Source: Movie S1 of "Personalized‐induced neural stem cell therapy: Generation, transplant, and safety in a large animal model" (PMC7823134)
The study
The authors take skin biopsies from dogs, grow out fibroblasts, convert them into induced neural stem cells (iNSCs) meant to carry anticancer proteins to brain tumours, and test the cells in culture, in mice and in dogs.

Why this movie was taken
It is part of the cell migration tests in culture, as a control with fibroblasts that were not converted to iNSCs. Cells were seeded in a two-well insert, which was removed the next day to leave a 500 µm gap; medium was then changed to neural induction medium and images were taken serially over 66 h. The frames are greyscale transmitted light, single panel, labelled "Fibroblasts", with no fluorescent marker shown. The cell layer starts on the left and the right side is cell-free. In the assay the second well could hold MDA-MB-231-Br tumour cells; none are labelled here, and whether any lie outside the view is not stated. The movie has 66 frames; the frame interval is not stated. Scale bar 200 µm.

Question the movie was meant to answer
How do unconverted fibroblasts move next to an open gap, and does their movement have any preferred direction?

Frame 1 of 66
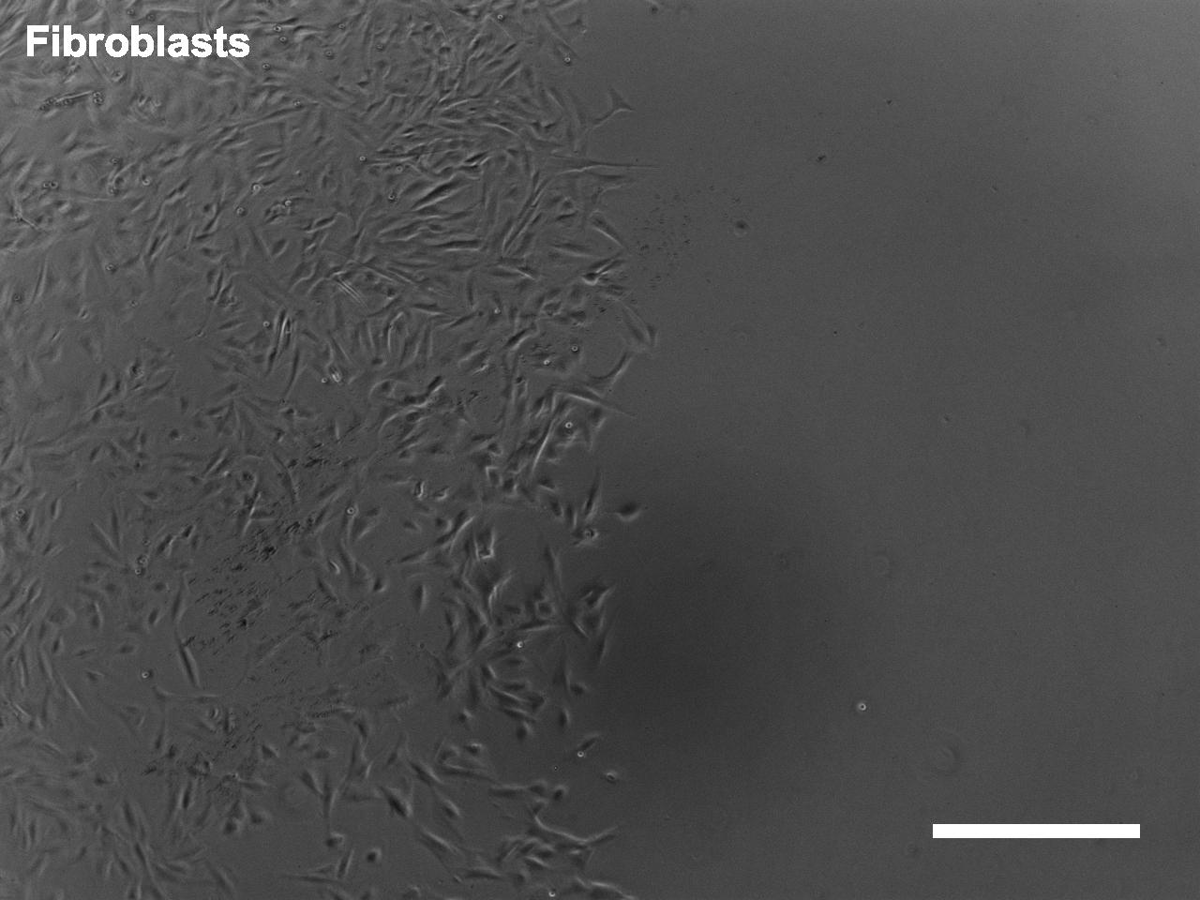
These are canine skin fibroblasts, mesenchymal cells that crawl singly. In such cells, Rac and Arp2/3-driven actin assembly pushes out a lamellipodium, integrin adhesions grip the substrate, and actomyosin contraction pulls the rear forward. Neighbours restrain one another: on collision a fibroblast usually retracts its protrusion and repolarises, so a cell at a free edge can keep protruding only toward open space. That crowding effect alone can drive net outward spread without any attractant, and the movie therefore probes whether unconverted cells show directed movement beyond it. Lifting the insert exposes bare substrate without cutting cells, so wound signals should be small, although the switch to neural induction medium may alter motility or division.

At the start, the population is still held near the line the insert wall left. Most cells are flat, attached spindles, packed into locally aligned streams in one part of the layer and sparser, with bare patches, in another, so pressure from neighbours probably varies along the front. Edge cells point in mixed directions; a few already extend thin processes into the gap, and one or two sit slightly ahead. The open side holds no attached fibroblasts and no opposing cell front across roughly 550 µm. A single frame cannot show speed or directional bias.

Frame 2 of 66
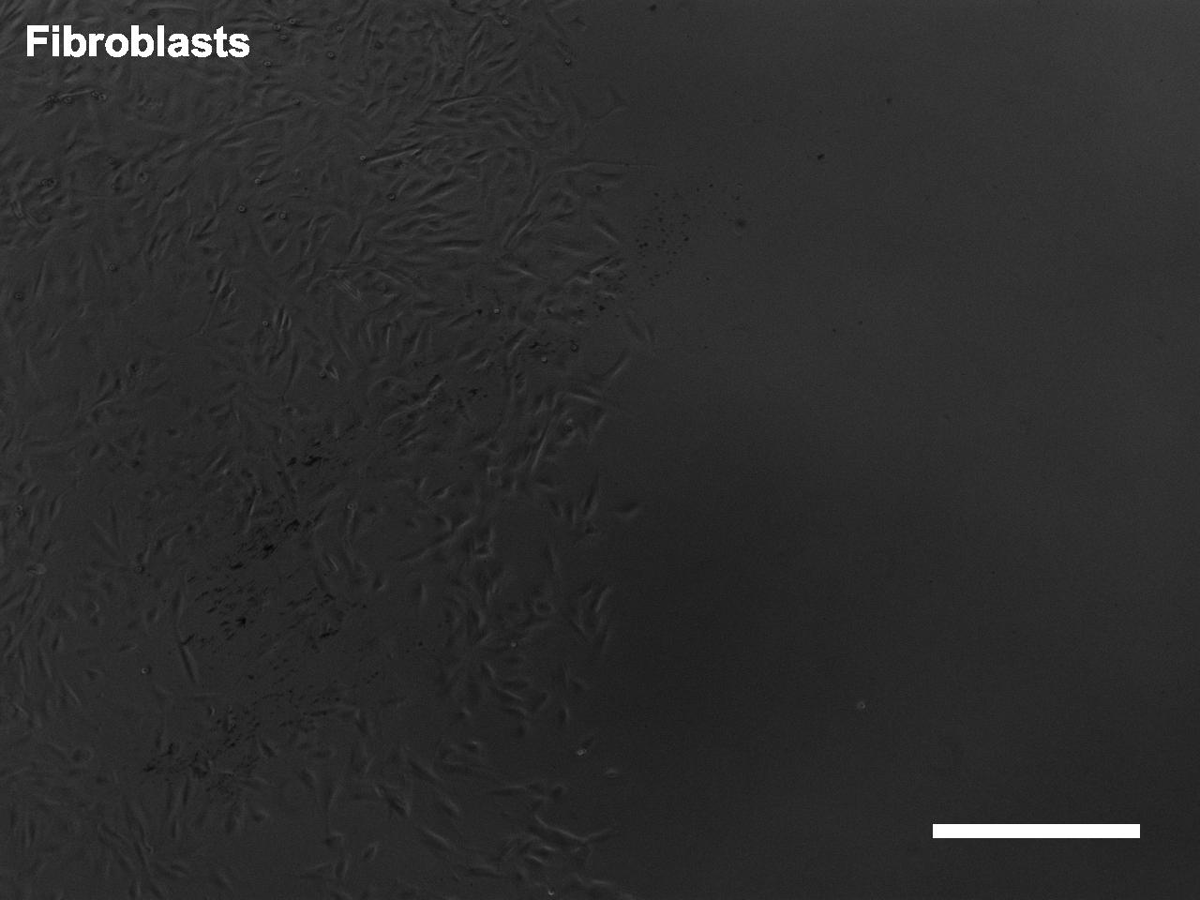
The fibroblast front has not measurably advanced. Edge cells, including the one or two sitting slightly ahead, keep nearly the same positions and mixed orientations, and inside the layer the same aligned spindles and bare patches can be matched one to one. The open substrate still holds no attached cell.

If the 66 frames are spread evenly over the 66 h, this step is about an hour. Fibroblasts in other cultures often crawl roughly 10–30 µm in that time, so displacement here looks to be at or below the low end of that range. The cells are probably still repolarising after insert removal and medium change: a newly freed edge has to build stable lamellipodia and adhesions before the cell body follows. Slow motility in induction medium would look the same. The whole image is dimmer, so the fainter outlines and apparently shorter thin processes at the edge should not be read as retraction or thinning of cells.

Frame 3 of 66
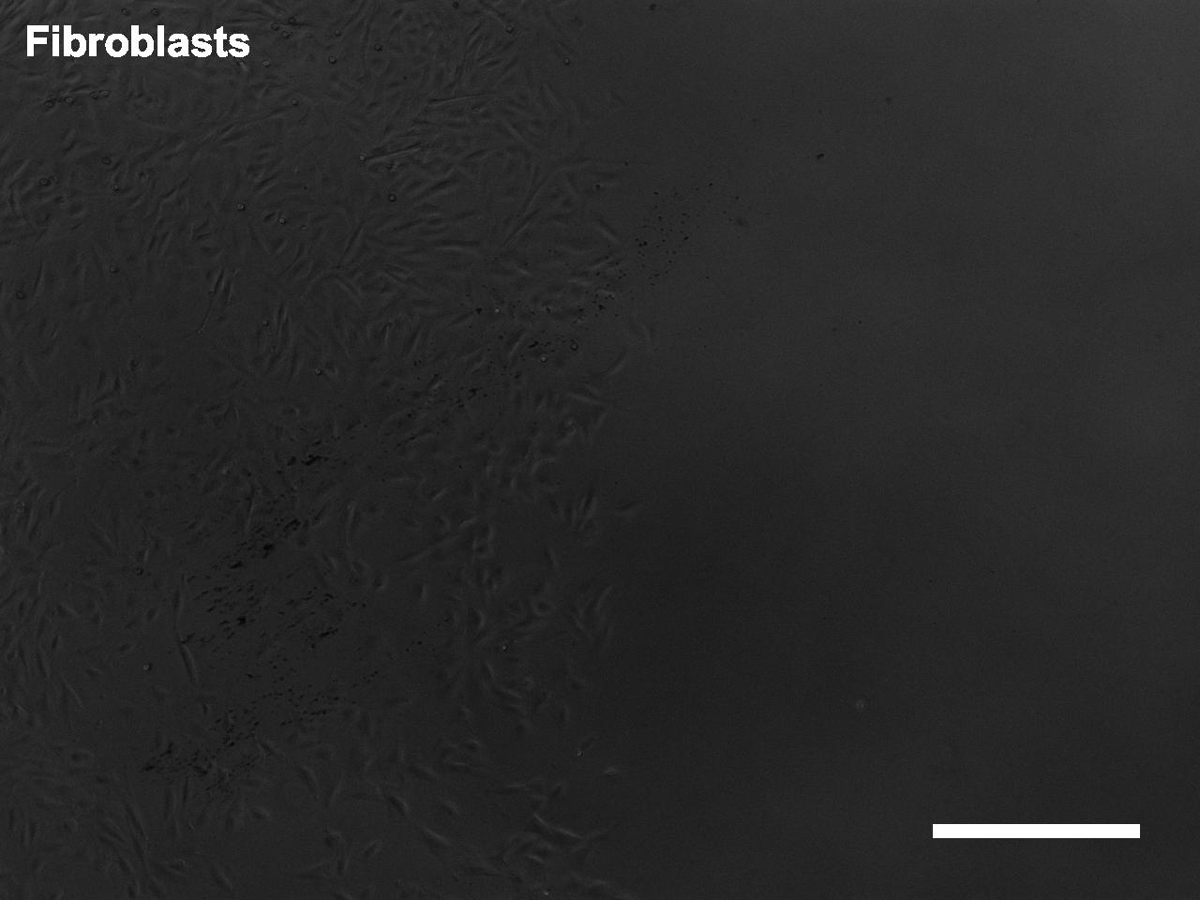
The fibroblast layer still has not moved measurably into the gap. Cells at the free edge, including those sitting slightly ahead, hold nearly the same places and mixed orientations, and no cell has detached onto the bare substrate. Behind them, the aligned streams and sparse patches persist, and a spindle with a long thin process toward the interior can be matched between frames, so there is no sign of the layer shifting as a sheet.

Two intervals without advance fit cells that are attached but have not yet turned protrusion into net translocation; small lamellipodial movements could be going on below what this contrast resolves. A repolarisation lag predicts that edge cells will later speed up and turn outward, whereas persistently slow motility in induction medium predicts little change, and these frames cannot separate the two. Cell outlines are fainter throughout, probably from focus or illumination, so this is not evidence of flattening or cell loss.

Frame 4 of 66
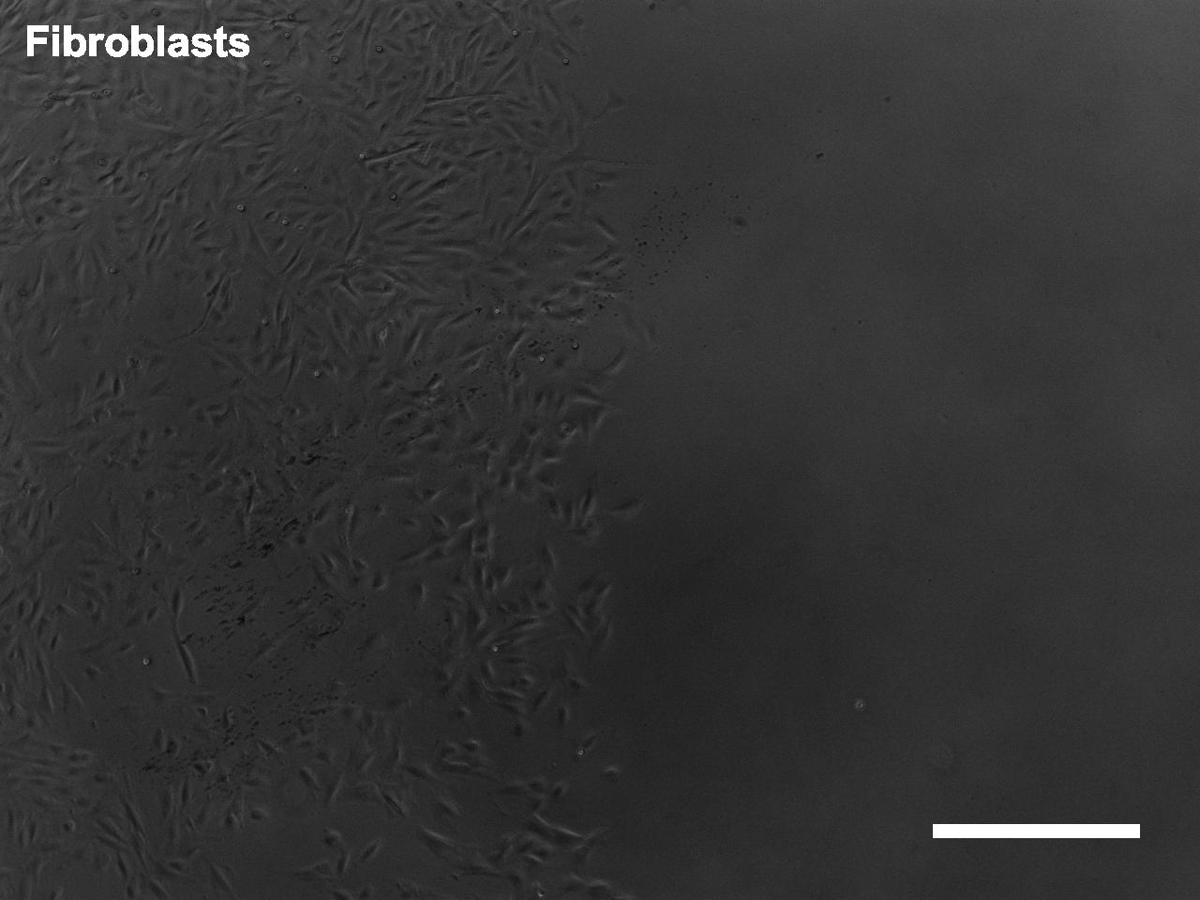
The fibroblast layer is still holding its edge. The outermost cells, including the small one lying just ahead of the mid-front, keep their places to within about a cell width, and no cell has crossed onto the open substrate. Inside the layer, the spindle with the long curved process stays put, and its neighbours keep their alignment, so neither single-cell crawling nor sheet movement has produced clear net displacement.

Cell outlines are sharper again, which supports the earlier reading that their fading was optical rather than flattening or loss. Along the denser part of the front, thin processes reach into the gap. The longest was already there in the first frame with nearly the same length, so it is not new growth but a protrusion held while adhesions and traction fail to move the cell body. A lasting outward bias still cannot be judged.

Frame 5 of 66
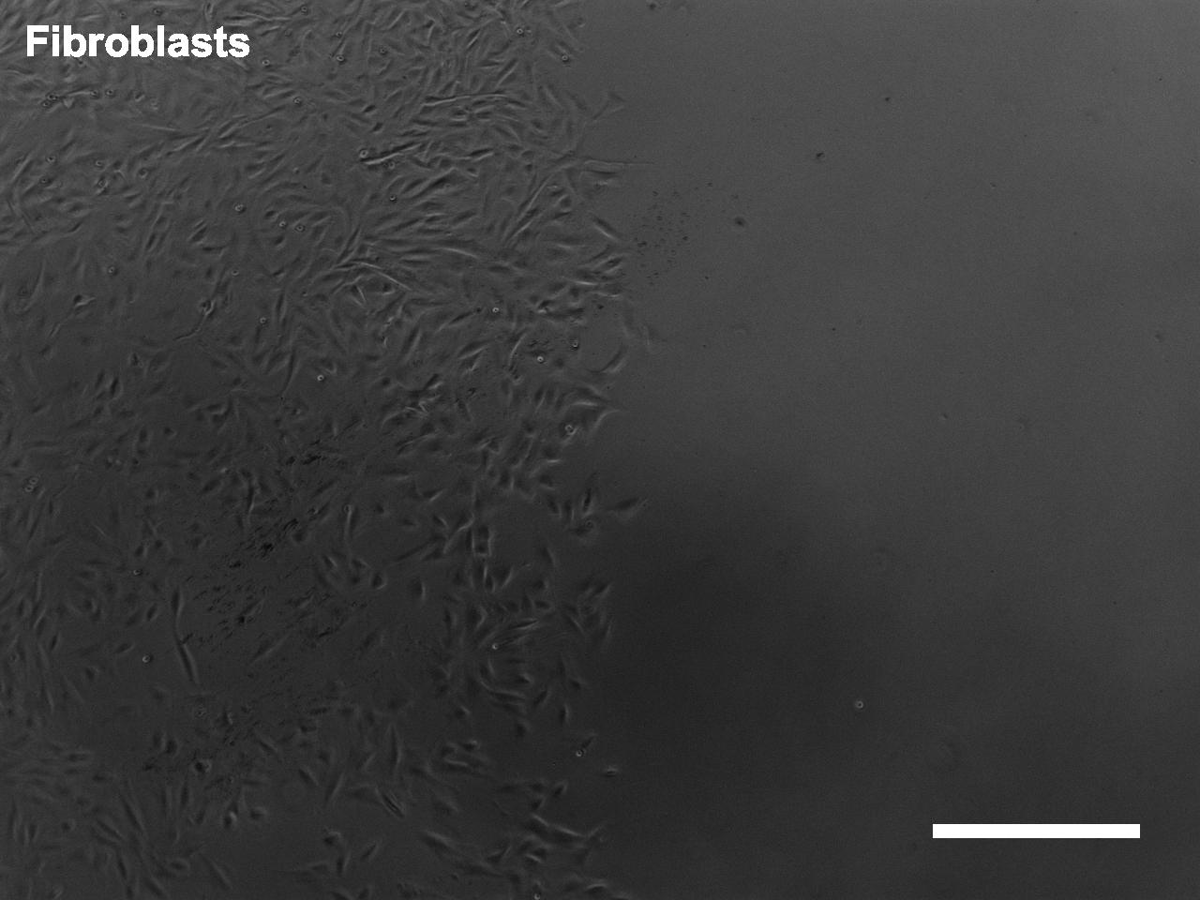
The fibroblasts again make no measurable advance. The small cell just ahead of the mid-front and the spindle with the long process inside the layer both keep their places, and no cell has entered the bare substrate, where only the background has brightened.

The thin processes noted last time along the denser part of the front are still there. One long, straight process reaches into the gap at nearly the same length and angle, with its cell body still at the edge. Because it persists, it is probably anchored at points along its length by integrin adhesions rather than being a brief ruffle. It has not pulled its cell forward, so traction at the front may not yet overcome adhesion at the rear and to neighbours. It could equally be a long-standing spindle tip, so it is weak evidence for outward polarity.

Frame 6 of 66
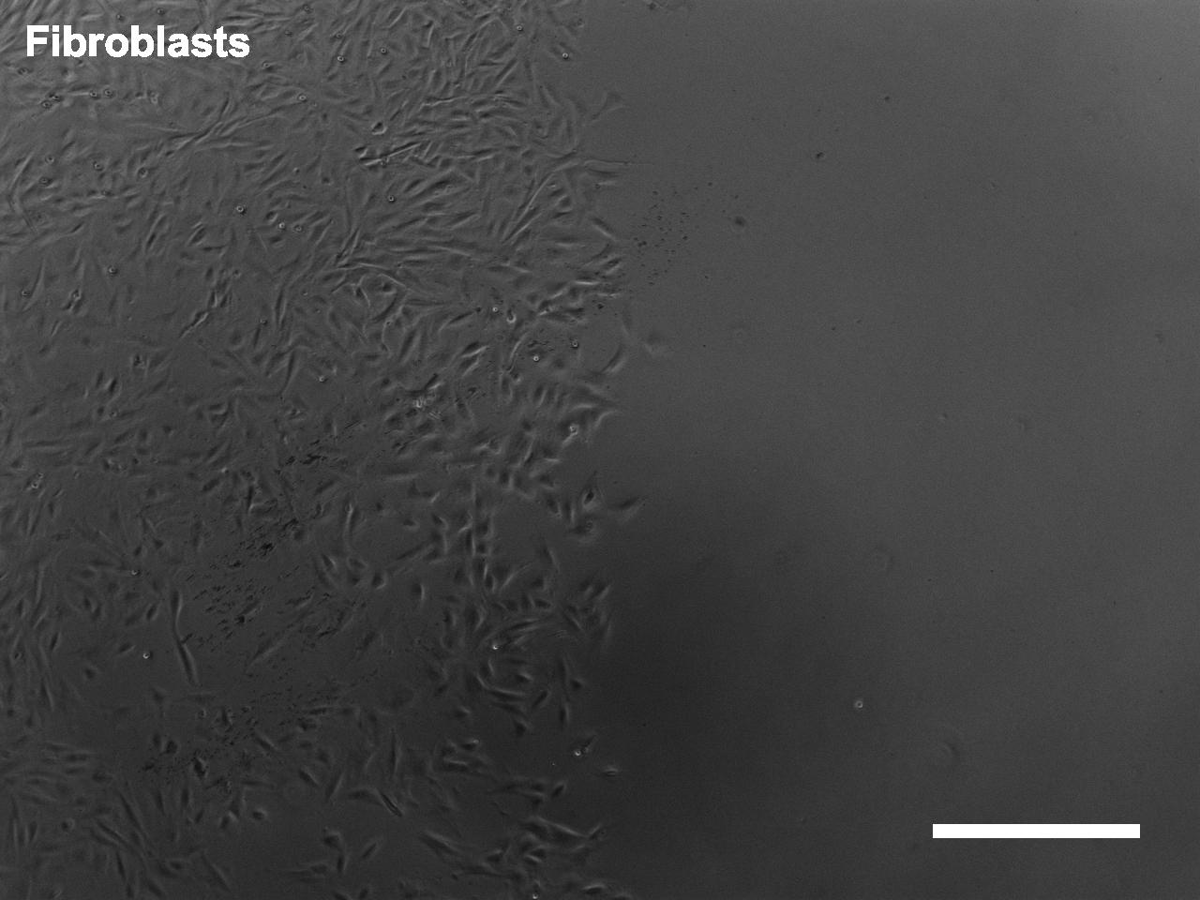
The fibroblasts remain almost stationary as a population, and the protrusions at their edge are mostly held, not cycled. The long straight process that reaches into the gap from the denser part of the front is fainter toward its tip but still reaches about as far as before, while its cell body stays at the edge. Its persistence fits integrin adhesions holding it along its length without enough traction to pull the cell forward, although an idle spindle tip would look the same.

Near the mid-front, a flat cell just ahead of its neighbours is clearer and perhaps 5 µm farther out, a possible first step of single-cell crawling that needs confirmation. Other edge cells hold their places. In the sparse interior, the elongated spindles also stay put despite nearby bare substrate, so free space alone is not yet producing rapid migration. A few bright spots among the denser cells could be rounding cells or debris; no division is visible.

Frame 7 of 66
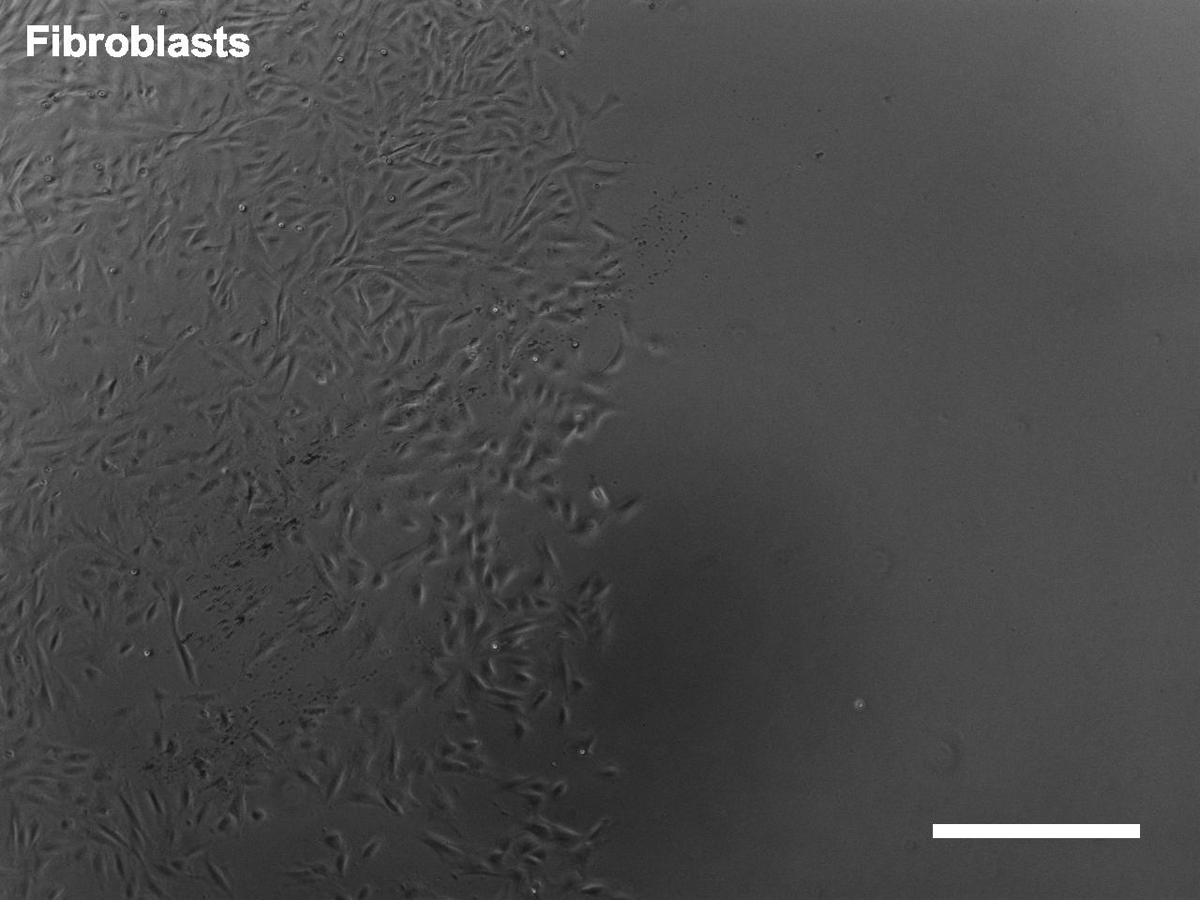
A fibroblast at the mid-front has rounded up, either to divide or after losing some of its adhesions. Where a spindle with short processes lay just behind the free edge, there is now a compact, bright-rimmed body roughly 15–20 µm long. Cells entering mitosis typically dismantle most focal adhesions and build a stiff actomyosin cortex, making them taller and more refractile. Interphase cells that partly detach can round by much the same actomyosin route (PMC10165398), so only two daughters re-spreading would settle it. More than half of the bright spots in the layer hold their places from frame to frame and are probably debris or loosely attached bodies; only a few come and go.

Net migration remains negligible. The neighbouring edge cell and the flat cell ahead of the mid-front stay put, so the latter's suspected outward step is not continuing. The long process reaching into the gap keeps its place, with its cell body still at the edge.

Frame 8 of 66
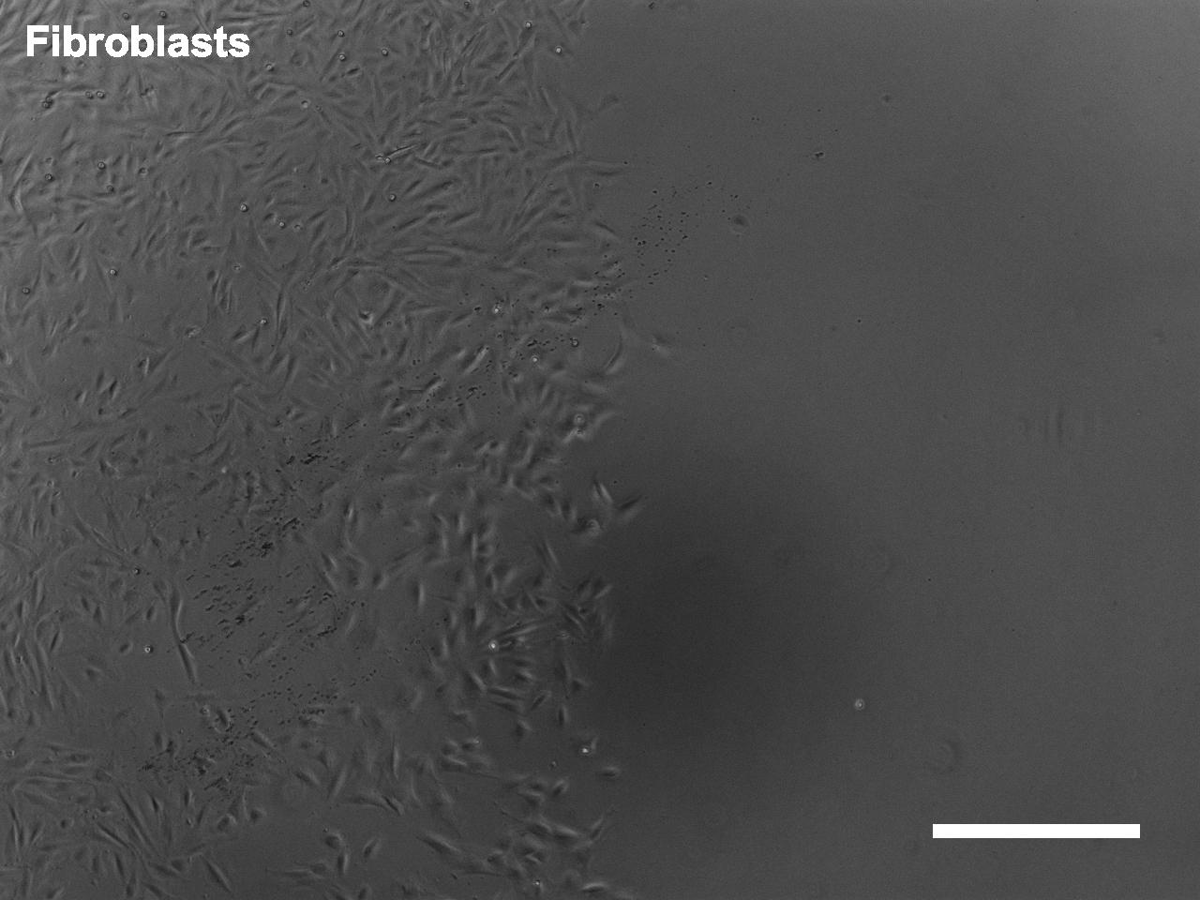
The fibroblast that rounded at the mid-front has re-spread within one interval, and as far as can be seen it did so as one cell. Its compact, bright-rimmed body is replaced by a narrow spindle whose two bright edges run side by side; the elongated cell next to it was already there before the rounding. With no second new body, division is not supported. The rounding fits a brief loss of adhesion followed by rebuilding of integrin contacts, and it argues against death. Another bright, rounded cell has appeared in the denser part of the layer, so rounding is scattered and not confined to the free edge.

Migration is still minimal. The interior spindle with the long process keeps its place against the dark specks around it, which are probably residue and serve as fixed landmarks. The neighbours of the re-spread cell barely shift, and the open gap gains no cells beyond the flat one already lying just ahead of the layer.

